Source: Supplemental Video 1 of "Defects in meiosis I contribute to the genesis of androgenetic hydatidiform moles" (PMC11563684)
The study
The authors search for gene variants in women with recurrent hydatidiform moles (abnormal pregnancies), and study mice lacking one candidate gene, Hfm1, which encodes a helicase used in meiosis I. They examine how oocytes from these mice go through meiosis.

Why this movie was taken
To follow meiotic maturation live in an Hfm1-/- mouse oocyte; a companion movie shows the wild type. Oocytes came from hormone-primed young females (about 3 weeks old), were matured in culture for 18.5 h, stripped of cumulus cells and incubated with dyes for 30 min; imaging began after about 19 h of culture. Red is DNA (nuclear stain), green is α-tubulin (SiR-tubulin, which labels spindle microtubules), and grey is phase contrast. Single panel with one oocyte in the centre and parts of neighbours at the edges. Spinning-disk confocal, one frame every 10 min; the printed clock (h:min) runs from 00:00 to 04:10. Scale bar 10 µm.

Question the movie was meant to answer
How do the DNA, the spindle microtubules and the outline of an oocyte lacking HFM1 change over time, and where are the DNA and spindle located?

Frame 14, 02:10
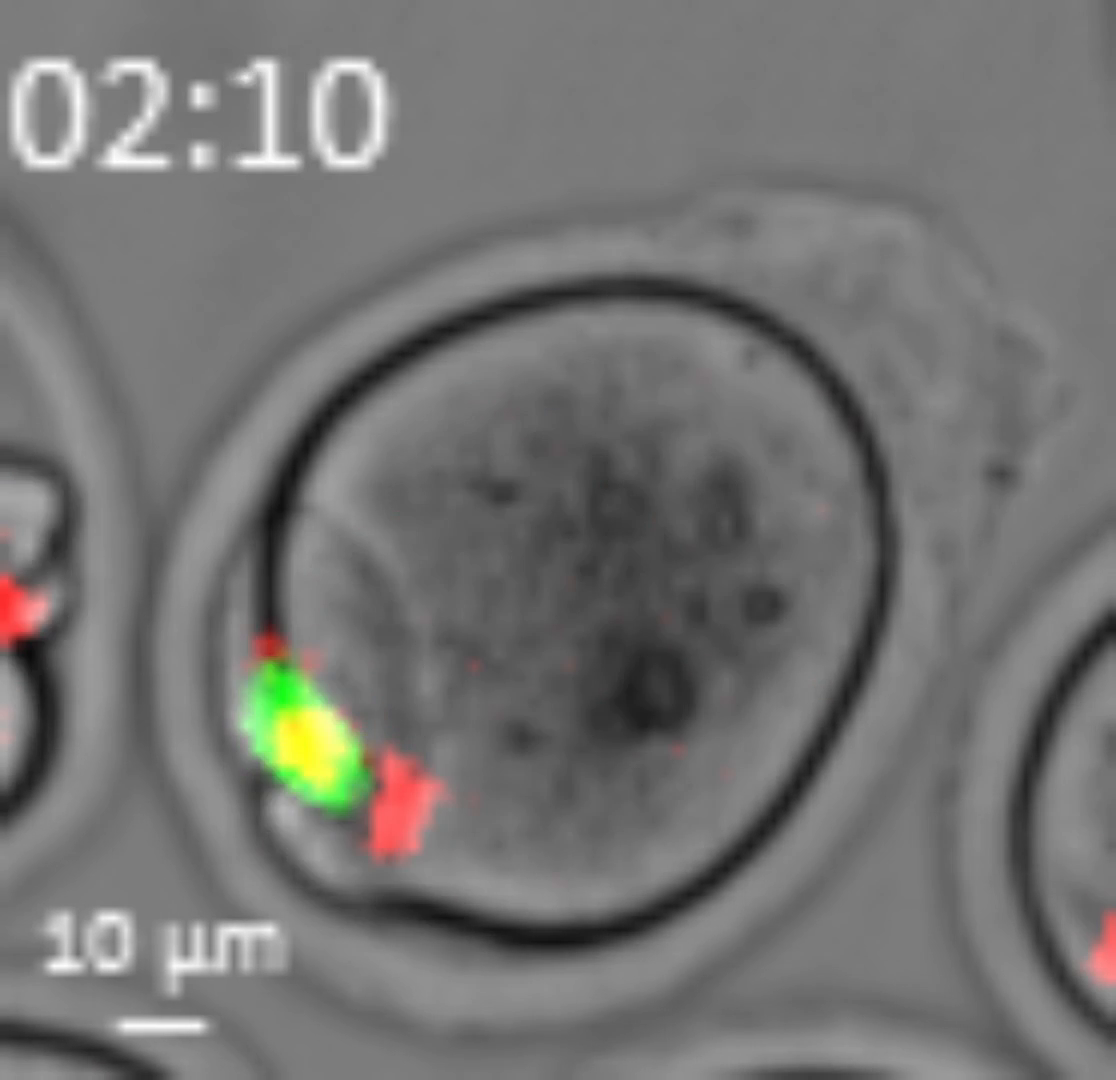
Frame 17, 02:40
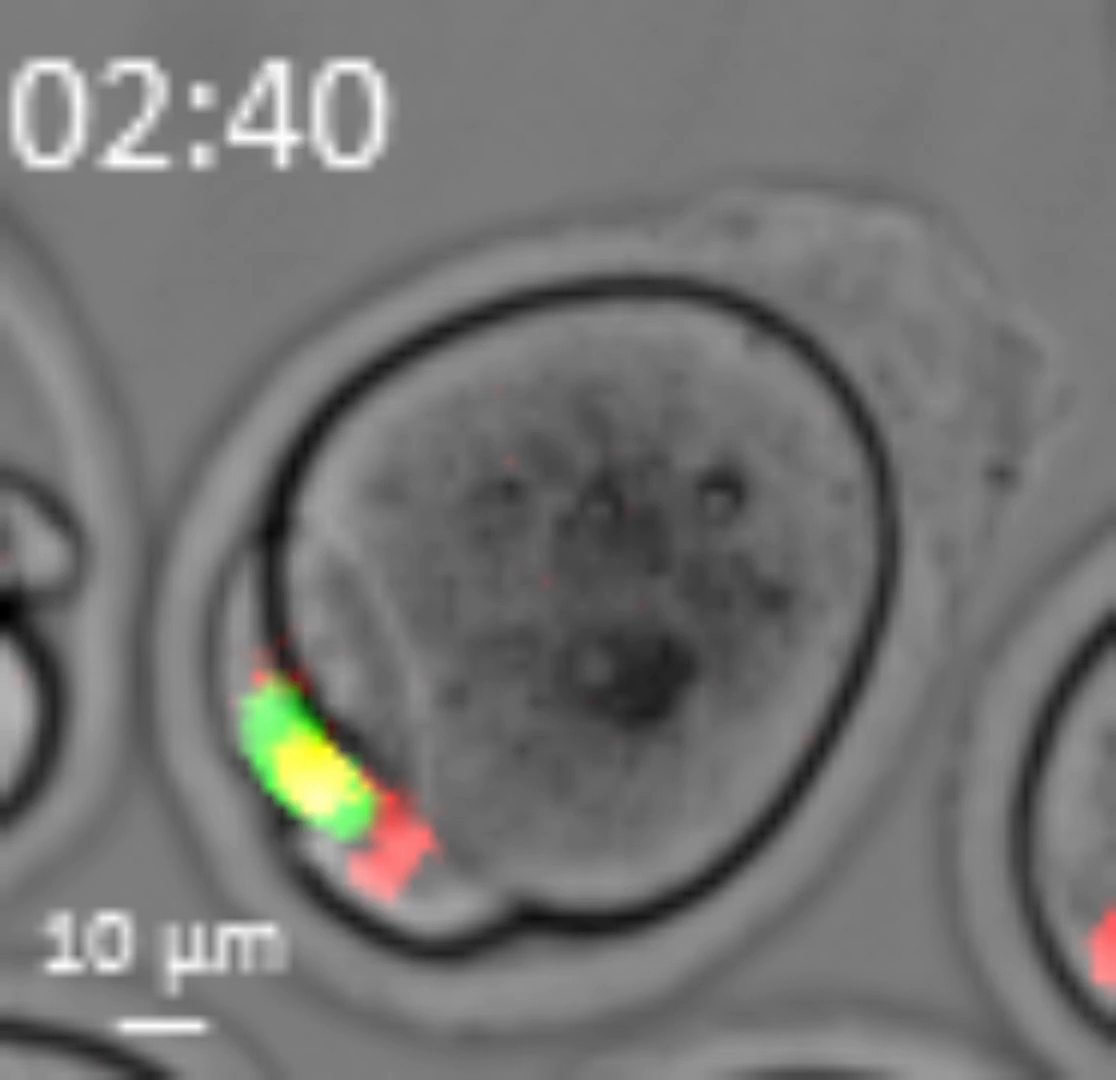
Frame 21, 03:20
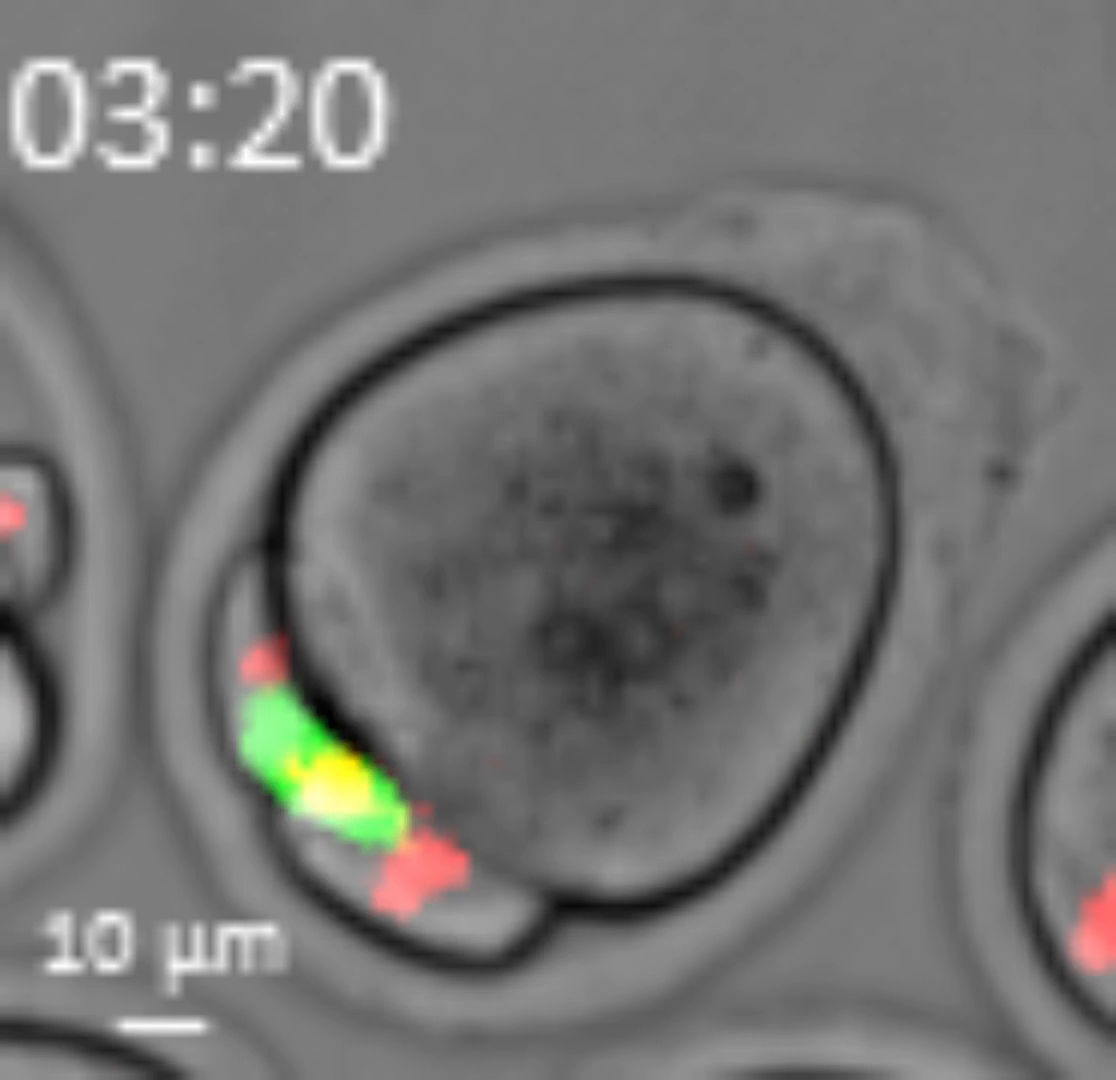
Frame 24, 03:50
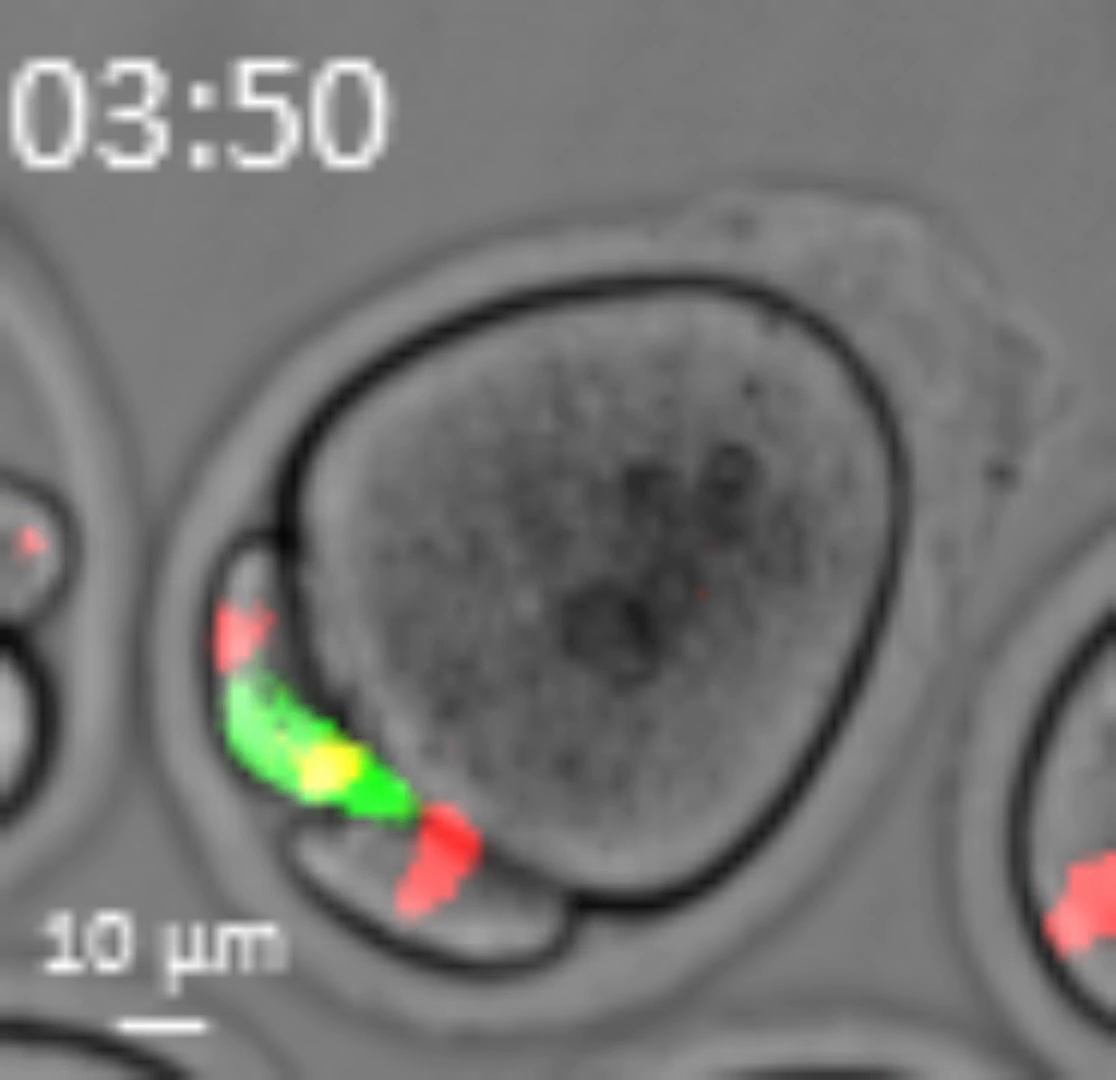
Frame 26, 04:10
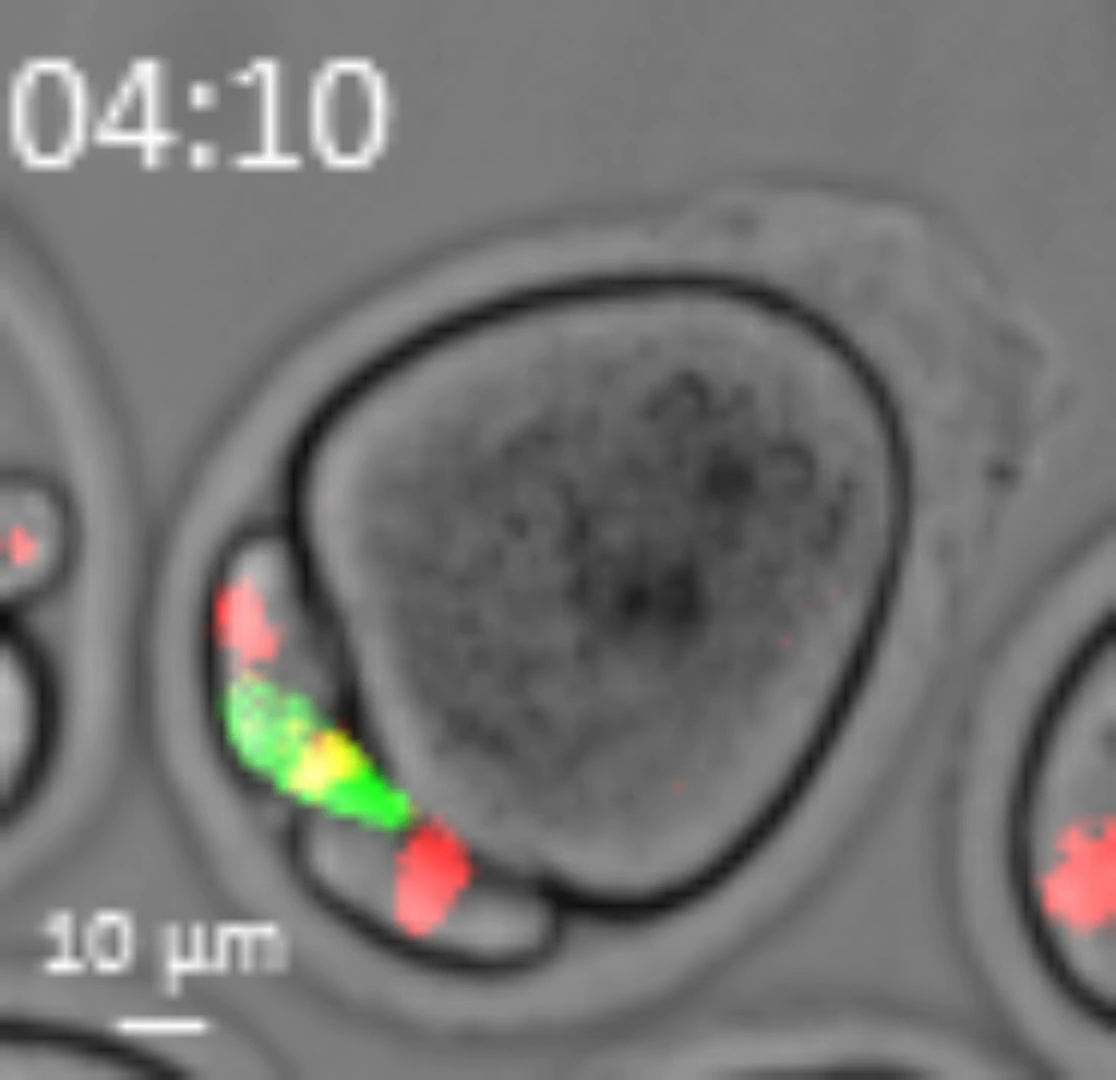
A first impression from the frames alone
Both ends of a dividing spindle, and nearly all visible DNA, lie outside the main egg outline, as if the egg were emptying itself. Seen: from about 02:40 a dark border grows on the egg side of the spindle. By 04:10 all three DNA groups and the tubulin lie in or over two lobes, and no comparable DNA is visible in the granular cytoplasm. Earlier notes put the final visible DNA area close to that of the starting mass. Established: a normal first division leaves one chromosome set in the egg, and an egg without maternal chromosomes is one proposed route to androgenetic moles. Inference: the defect may be in where the division cut falls relative to the spindle as well as in chromosome pairing, because DNA groups at both spindle ends end up on the same side. Limits: one plane, one oocyte, abscission not shown.

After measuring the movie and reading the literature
Mutant mouse egg pushes out nearly all chromosomes
In the one filmed egg lacking HFM1, the dividing spindle lies along the surface and nearly all visible DNA ends up in or over two small outer lobes, which the source paper already reports, with this same movie, as a way to make an egg without maternal chromosomes.

Some tests this claim needs cannot be run. The movie shows one mutant oocyte, with no z-stack or membrane marker, and ends before the lobes separate. Whether the egg finally lost every chromosome, and why, is untested here.

What is seen fits the first reader's note, in 1 of 1 mutant oocytes. A normal first division leaves one chromosome set in the egg (established). Here, by 04:10, DNA lies at both spindle ends and in its middle, in or over two lobes. No comparable DNA is detected in the egg, while the same threshold finds egg DNA in 17 of 17 wild-type frames. DNA area ends near its starting value, although red is clipped and cannot count chromosomes.

Four measurements temper this. First, the border round the lower lobe is later than the reader said: present on 0 of 9 profiles at 02:40, 2 of 9 at 03:20 and 9 of 9 at 03:30. Second, 19-26% of the lower DNA group lies on the egg side of that line in the last three frames, about 8% of all DNA in frame 26, so "nearly all" is right and "all" is not shown. Third, red specks lay inward of the mass at 00:40-00:50, with no tracked fate, and tiny faint blobs flicker later. Fourth, the tubulin axis, 73-82 degrees from the radius through 03:20, is 61-68 degrees at the end, so the spindle is not strictly parallel to the surface.

The best explanation, inferred, is that a spindle along the surface lets each DNA group raise its own lobe, with the cut falling between both and the egg. I give 0.75 that this oocyte was losing all or nearly all its chromosomes. Retained chromosomes, lobes that fuse back and cell damage share the rest.

The paper already says this. Its text names this video as an oocyte extruding all its chromosomes and counts 4 of 29 MII mutant oocytes, so 25 of 29 did not fully empty; it proposes actin caps around both sets. Figure 7A shows the arrangement in fixed oocytes, Figure 8 this oocyte to 03:20, Figure 9 the proposed route to moles. The supplement passages and Supplemental Figure 23 add no live data. The authors report the same endpoint in Mei1-/- oocytes, and a drug does something similar in meiosis II.

What is left is the late border of the lower lobe in one cell. The observation is real, but it is the source paper's own conclusion, so I score it low.

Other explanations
Shares add to 0.25. 1) A DNA set, or some chromosomes, stays in the egg (0.12): for, lower DNA overlaps the border, early specks inward of the mass have no tracked fate, no z-stack, clipped red; against, area and summed red at the end match the start, and the x10/0.30 objective should give a deep section (inference). 2) Lobes lie partly above or below the egg or later fuse back (0.09): for, an inner arc over the egg in frames 8-21 suggests tilted lobe edges, and abscission is not seen; against, border dips deepen from a median of 6 to about 60-75 grey levels. 3) Damage from culture, dye or light (0.04): one cell; against, the wild-type oocyte imaged in the same way kept its egg DNA, but it was at a later stage. Display thresholding as the sole cause is unlikely: a lower threshold found only tiny blobs and the control DNA is detected.

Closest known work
Nearest: PMC11563684 (opened; the source): the same finding in the same oocyte. Left as new: only the timing of the lower border, 03:30, after Figure 8 ends. The group's Mei1-/- work (reference 6) has the same endpoint by a not identical course; not found in three searches and known only through the source. PMC7162913 (passages opened): low-dose nocodazole extrudes all chromosomes into the second polar body; differs by drug, meiosis II and no segregation. PMC7327073 (passages opened): oocyte-specific Hfm1 loss gives abnormal spindles, lost actin caps and failed polar body extrusion; the passages read do not report emptying. PMC3179692 and PMC8448345 (abstracts in search only, not opened): chromosomes induce cortical caps; spindle rotation is needed in meiosis II.

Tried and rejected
Line profiles from DNA to egg centre gave no reliable border, in many frames no dip at all, because coloured pixels mask the membrane; replaced by fixed oblique profiles. The line fit is not usable in frames 17-21 (residuals 11-35 px), so egg-side fractions there are not used. An early rotation from perpendicular (DNA axis 18 degrees from the radius at 01:00) was not accepted because the tubulin body was nearly round (114 x 89 px) and already tangential. DNA content from red was rejected because of clipping. Tests that cannot be run: z-stack, membrane marker, chromosome count, abscission, fertilisation, other mutant oocytes.

